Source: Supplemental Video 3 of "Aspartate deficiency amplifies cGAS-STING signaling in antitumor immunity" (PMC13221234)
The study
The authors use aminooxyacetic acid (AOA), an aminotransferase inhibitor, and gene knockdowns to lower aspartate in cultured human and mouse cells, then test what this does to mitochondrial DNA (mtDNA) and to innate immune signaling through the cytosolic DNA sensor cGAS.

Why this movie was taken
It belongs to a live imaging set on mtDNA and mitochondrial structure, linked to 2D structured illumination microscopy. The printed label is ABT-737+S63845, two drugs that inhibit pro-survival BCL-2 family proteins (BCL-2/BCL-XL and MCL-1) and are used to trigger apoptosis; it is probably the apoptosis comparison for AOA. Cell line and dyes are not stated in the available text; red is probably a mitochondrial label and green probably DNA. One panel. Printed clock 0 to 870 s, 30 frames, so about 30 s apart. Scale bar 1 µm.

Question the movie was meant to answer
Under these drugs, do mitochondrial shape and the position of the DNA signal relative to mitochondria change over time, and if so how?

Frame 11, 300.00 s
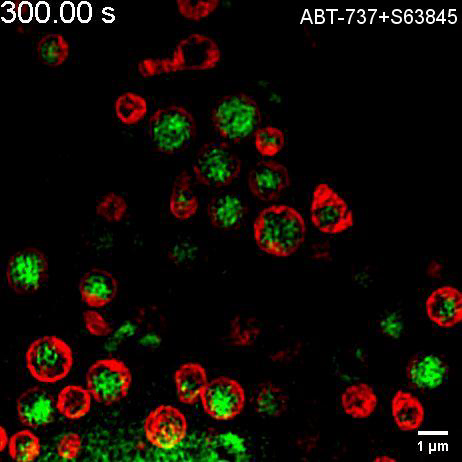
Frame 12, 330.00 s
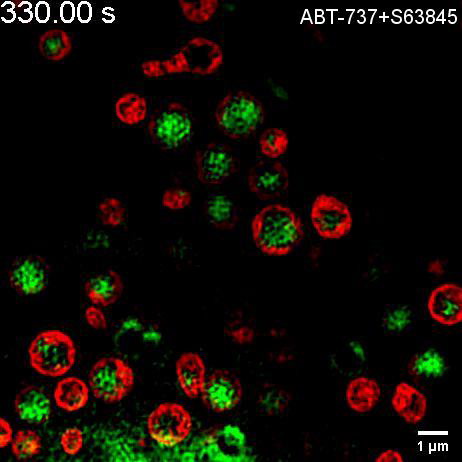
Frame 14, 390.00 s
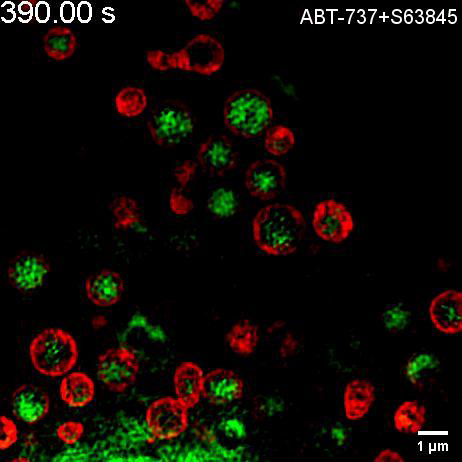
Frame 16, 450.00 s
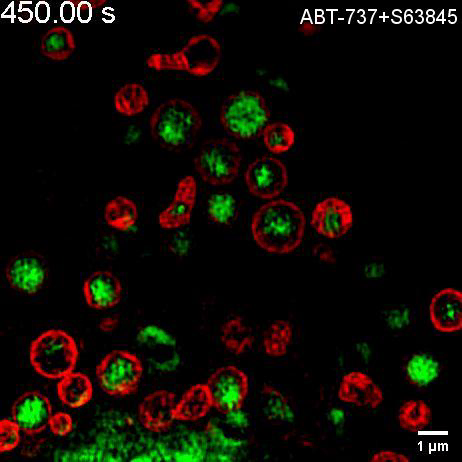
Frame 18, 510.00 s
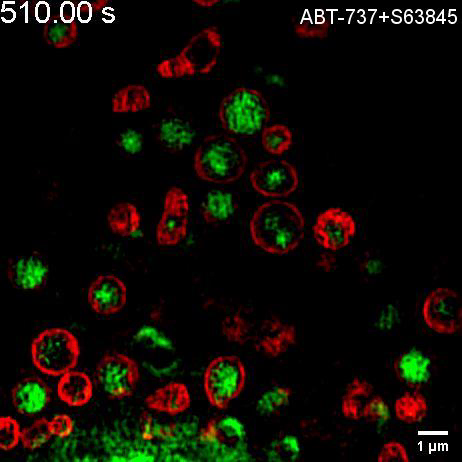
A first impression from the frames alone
One mitochondrion loses most of its DNA signal behind a closed rim, and its rim opens only later. Frames: DNA falls from a central mesh to thin strands by 360-390 s and specks by 600 s while the rim stays closed and about 1.5-1.6 µm wide; about a quarter remains at 420 s against about three quarters in a bright neighbour. The rim frays at 780 s and remains open at 810-870 s. Established: in other cells with caspases blocked, BAX/BAK pores permit inner-membrane herniation and mtDNA escape. Inference: the order here, signal loss before the visible gap, does not fit spillage through that gap; it fits DNA breakdown, dye loss, nucleoid movement in depth, or escape through an opening outside this section.

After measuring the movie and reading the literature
Swollen mitochondrion dims inside before its rim gaps
In one cell given two apoptosis-inducing drugs, one swollen mitochondrion lost most of its DNA-dye signal about five minutes before a clear gap appeared in its stained inner membrane, but the movie cannot say whether DNA or only dye was lost.

Untested first: there is no TFAM or other dye-independent DNA marker, no z-stack, no potential sensor and no second movie with these drugs. The order of signals is seen; its cause is not.

After ABT-737 and S63845 the mitochondria of this cell are mostly swollen spheres. Green is SYBR Gold and red is PK Orange, an inner-membrane dye; both were washed out before imaging. The red rim is therefore inner membrane, and green is a dye reading of DNA.

In the large sphere beside the nucleus the green mesh thins to strands and then specks. Its lumen signal is 0.57 of the start at 300-360 s, 0.27 at 390-480 s, 0.13 at 750-780 s and 0.04 at the end; medians of seven other spheres are 0.92, 0.85, 0.67 and 0.70. A second, refitted measurement agrees. The rim shows no gap to 690 s and one of 80-85 degrees at 840-870 s. Smaller gaps measured at 720-810 s are not secure, because the same measure reports up to 55 degrees on another, dim rim; fraying then is visible by eye. Most signal was gone about five minutes before the clear opening, so that gap was not the main exit.

Dimming and opening need not be linked. Of three rims measured for both, all three lost lumen green and one clearly opened: the touching small sphere fell to 0.13 and never opened, though it started faint, and another large sphere fell to 0.22.

The sphere swelled from 1.21 to 1.48 µm, and no extra green appeared around it in the plane. SYBR Gold staining depends on membrane potential and bleaches in SIM, while PKMO leaves only partly on uncoupling. Loss of dye with swelling is the simplest reading, by inference. Uniform bleaching fails, since similarly dim spheres kept their signal; why they did so is unexplained. Movement out of the plane, breakdown inside, or an unseen opening remain possible, and the gap may partly be a tilted edge.

Mock and AOA movies show no such sphere in the frames viewed, but are half as long. The paper's Figure 4G circles a different mitochondrion at 510-570 s and nothing on this one is reported in the passages read. The closest work opened used the same drugs with caspases blocked, saw inner-membrane extrusion and then TFAM outside, and found PicoGreen unusable live because of bleaching.

This is a genuine sequence in one object, probably dye loss with swelling, and of low interest until repeated with TFAM in three dimensions.

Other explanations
1. DNA moved out of the optical section, about 20%. For: single plane, mesh changes each frame, swelling spreads it. Against: loss nearly monotonic while A stays a sharp ring to about 690 s. 2. DNA breakdown behind a closed rim, about 8%. For: mesh, strands, specks. Against: no independent DNA reporter; dye loss looks the same. 3. Release through an opening above or below the plane, about 12%. For: these drugs with caspase inhibitor release nucleoids in published work. Against: no added green in the plane around A, slow loss. 4. Spillage through the visible gap as the main loss, about 2%: only about 0.13 remained by 750-780 s. 5. Bleaching, saturation or clipping alone, about 3%: dim unsaturated peers did not follow, though clipping exaggerates the end. Separately, the gap may be partly a tilted or out-of-focus edge: the upper rim dims over several frames as the outline turns oval; adjacent C stays sharp.

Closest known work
Nearest opened: PMC6120664 (passages read). Same: ABT-737+S63845 and late inner-membrane failure. Differs: caspases blocked, TFAM protein and outer membrane followed, order is extrusion, permeabilisation, then nucleoids outside, 10-100 min after outer-membrane permeabilisation and not in all mitochondria; authors found live PicoGreen impossible because of photobleaching. What is left as new: in one object, DNA-dye signal mostly gone before a visible inner-membrane gap, cause unknown. Also opened: PMC6143240, SYBR Gold SIM in healthy cells, potential-dependent staining, 66% signal after 100 SIM frames; PMC9907107, PKMO marks inner membrane, light damage swells mitochondria stained with its non-COT analogue; PMC8901441, BAX/BAK set the speed of TFAM-GFP release, scored per cell. Not opened, search listing only: PMC4463621, enzyme-triggered nucleoid destruction followed with PicoGreen.

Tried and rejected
Uniform bleaching as sole cause: rejected by peers. Saturation: absent in A; dim peers used. Display offset alone: inferred insufficient. A as unique in dimming: rejected, C and D also lose lumen green. Failed measurements: first tracks of D, E, F, G, I drifted; D, F, I re-tracked and overlaid, E and G dropped; tracking of the upper-left sphere locked onto the printed clock, so its numbers are discarded and its late dimming rests on the eye only; the gap measure gives false gaps up to 55 degrees on dim D; the Mock sphere track jumps.

